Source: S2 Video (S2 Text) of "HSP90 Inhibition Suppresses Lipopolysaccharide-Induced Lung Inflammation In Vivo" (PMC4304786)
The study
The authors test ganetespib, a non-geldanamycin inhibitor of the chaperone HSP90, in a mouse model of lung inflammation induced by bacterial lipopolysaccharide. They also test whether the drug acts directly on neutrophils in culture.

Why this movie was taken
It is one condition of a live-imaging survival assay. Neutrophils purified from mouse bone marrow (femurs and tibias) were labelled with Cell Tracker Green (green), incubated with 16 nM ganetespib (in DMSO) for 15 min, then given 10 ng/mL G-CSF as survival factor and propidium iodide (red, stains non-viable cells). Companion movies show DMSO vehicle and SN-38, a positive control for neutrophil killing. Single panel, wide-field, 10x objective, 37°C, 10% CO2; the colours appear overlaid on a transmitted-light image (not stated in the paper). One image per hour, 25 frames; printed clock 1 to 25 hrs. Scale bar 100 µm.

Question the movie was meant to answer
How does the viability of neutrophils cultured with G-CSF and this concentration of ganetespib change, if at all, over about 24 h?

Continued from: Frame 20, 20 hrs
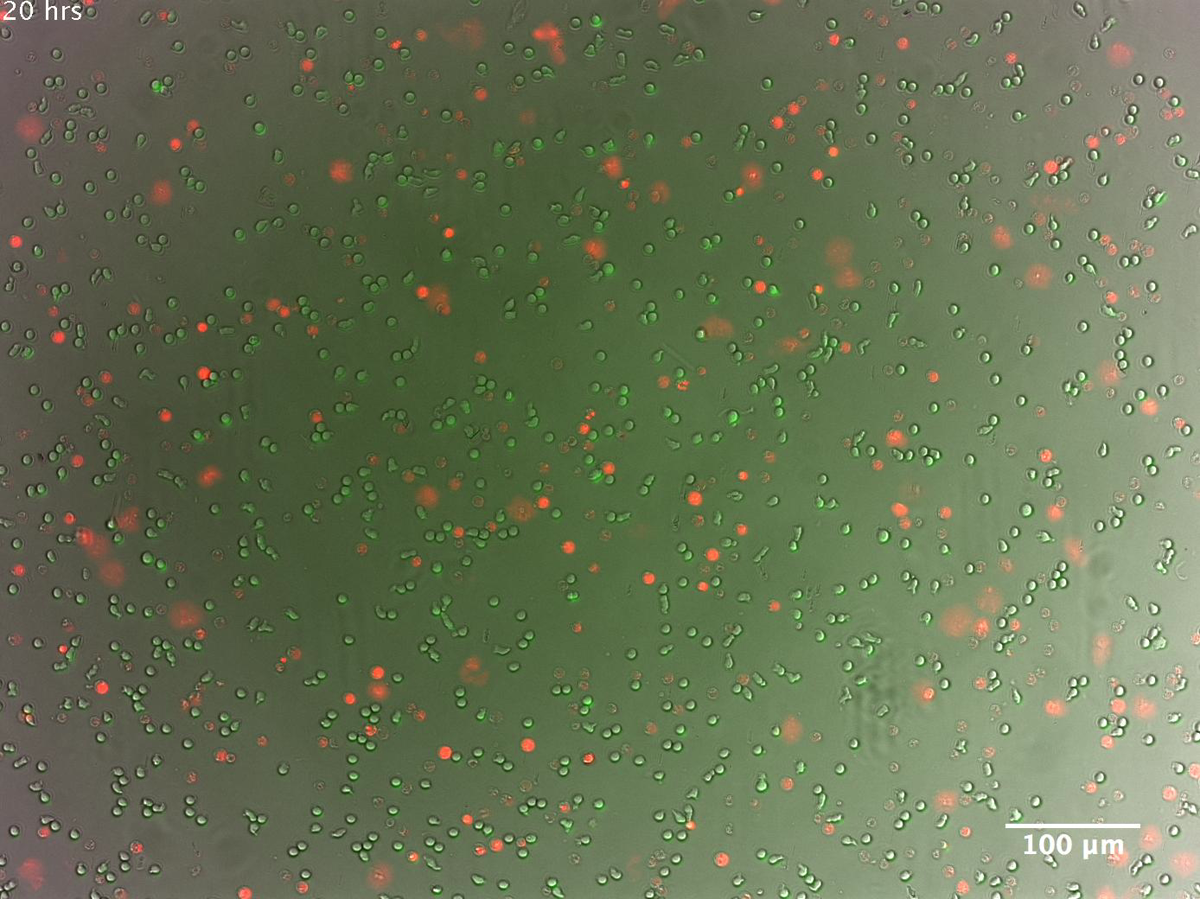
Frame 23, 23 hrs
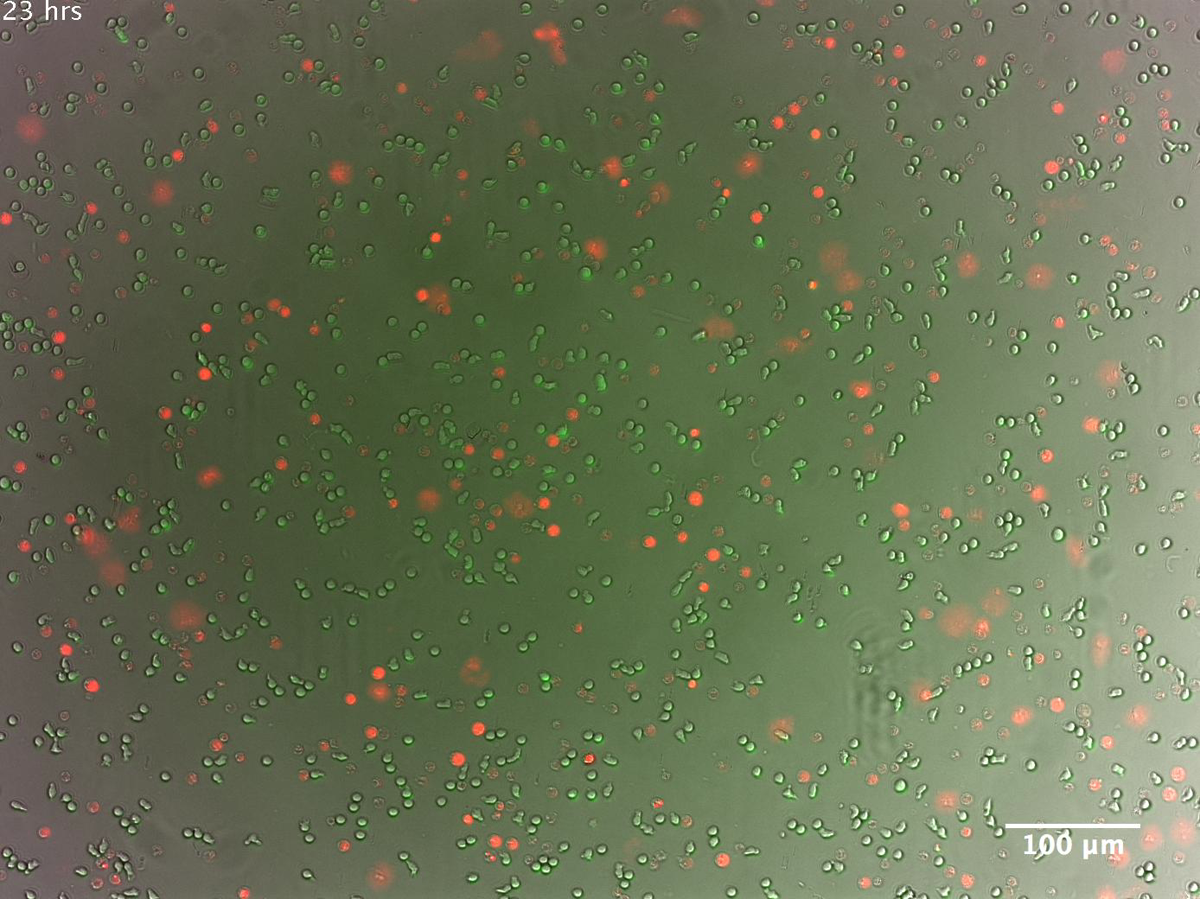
The neutrophils continue their slow attrition, and at 23 h hundreds still exclude propidium iodide and clearly outnumber corpses and ghosts. G-CSF-supported survival has therefore persisted in most cells through nearly the whole assay at 16 nM ganetespib, although cells in early apoptosis would still be counted as alive. A speckled nucleus near the field centre at 20 h is only a pale ghost by 21 h, again fitting rapid loss of DNA already cut during apoptosis. Fresh speckled nuclei appear at 22 h, so cells are still failing one by one.

Survivors remain elongated or tailed and regroup each hour. A compact corpse above and right of centre appears to travel roughly 50 µm in steps and then change direction, and a broader corpse to its lower right moves about 45 µm, while nearby hazy corpses hold still. Pushing by crawling neighbours probably explains this better than uniform drift. Preserved survival and shape change argue against strong toxicity, but only the vehicle movie can exclude a modest effect.

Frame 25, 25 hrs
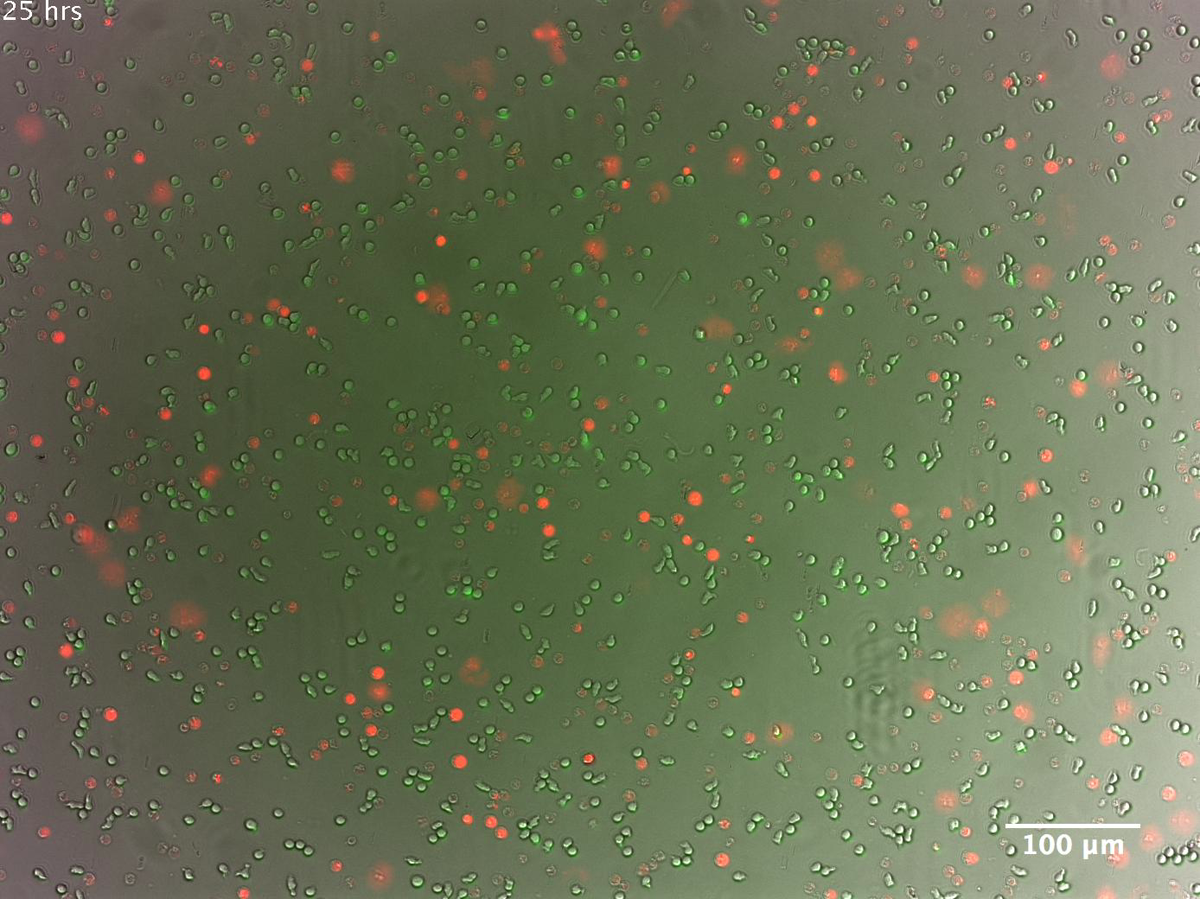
Slow, staggered death continues to the end: at 25 h about 700 neutrophils, some two thirds of those intact at 2 h, still exclude propidium iodide and keep smooth, Cell Tracker-bearing bodies, clearly outnumbering corpses and ghosts. Isolated cells are still failing, including speckled, probably fragmented nuclei that first stain at 25 h in the upper left and right of centre, but there is no terminal wave. G-CSF-supported survival has therefore outlasted the assay in most cells at 16 nM ganetespib.

Survivors remain elongated or tailed and regroup hourly. A corpse above and right of centre shifts about 20 µm by 24 h and then stops, while a nearby hazy pair holds still, again fitting local jostling by crawling cells.

Either HSP90 is only partly inhibited at this dose, or the survival pathway tolerates its inhibition; this movie cannot tell which. Strong direct killing is unlikely: in the SN-38 movie most cells are already dead by 14 h. The vehicle movie does end with about half as many propidium-positive corpses, roughly 90 against 190 from similar starting numbers, so a modest excess of death with ganetespib is possible, though one field per condition cannot establish it.

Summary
Bone-marrow neutrophils are primed to die by apoptosis. G-CSF signalling is known to delay this, partly through kinases that HSP90 helps stabilise; in human neutrophils, PI3K, Akt or Mcl-1 inhibitors hasten apoptosis despite G-CSF or GM-CSF (PMC11633501). Intact cells retain Cell Tracker, while propidium iodide marks late membrane failure.

At 1 h nearly all cells excluded propidium, and only a few dozen were positive. Positives rose from about 60 at 2-3 h to 140 at 5 h and nearly 190 at 7 h, probably cells already damaged or committed to apoptosis. Fresh failures then fell from about 40 to 20-25 an hour and continued cell by cell to 25 h, with no second wave. The positive count stayed nearly level after 7 h because many stained nuclei faded into pale ghosts as new cells failed, so it underestimates cumulative death. Some corpses kept compact nuclei, while others swelled into broad, hazy ones.

Survivors were mostly round from 2 to 5 h. From about 11–14 h more were elongated or tailed, and they regrouped hourly, suggesting crawling. At 25 h about 700 still had smooth bodies and excluded propidium, against about 1,000 at the start.

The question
With G-CSF and 16 nM ganetespib, neutrophil viability falls mainly between 3 and 7 h and only slowly afterwards, and about two thirds of the cells are still membrane-intact at about 24 h. The movie answers this descriptive question fairly clearly: 1 h gives the baseline, 5 and 8 h the early loss and its end, 14 and 20 h the slow attrition, and 25 h the large surviving population. Counts are approximate and cells may enter or leave the field.

Whether the drug affects survival is only partly answered. The companion movies exclude rapid, widespread killing: with SN-38 most cells are dead by 14 h. The vehicle movie follows the same time course as ganetespib but plateaus at about 90 positives instead of 190, from similar cell numbers. The GM-CSF pair differs in the same direction. This hints at modestly more death with ganetespib, much of it in the first 7 h, but the G-CSF gap is already present by 2 h and each condition is one field, so preparation or plating could explain it. Early apoptosis is unseen, and HSP90 inhibition was not verified here.

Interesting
1. Dead nuclei follow different courses: speckled ones often fade within an hour or two, some stay compact, and others become hazy and persist from 5 to 25 h. This could separate secondary necrosis after apoptosis from primary lysis or NET-like decondensation. Hazy corpses also form in vehicle, so the drug is not required. The difference is clear, its cause uncertain, and some apparent fading may be corpses that moved. Test with a caspase reporter, annexin V, citrullinated histone staining, and caspase or PAD4 inhibitors.

2. Survivors change from mostly round at 5 h to often elongated or tailed by 14–25 h. Vehicle-treated cells change in the same way, so this belongs to the culture rather than to ganetespib. G-CSF, adhesion or signals from dying neighbours might restore polarity. I am sure of the shape change and unsure of the cause. Test with minute-scale tracking, actin imaging, G-CSF-free controls and conditioned medium.

3. Some corpses move 20–50 µm while neighbours stay put, including a hazy one that went about 30 µm between 18 and 19 h; crawling survivors perhaps push or carry them. Confidence is moderate because hourly images may mismatch corpses. Test with faster imaging, inert beads and an actin inhibitor.

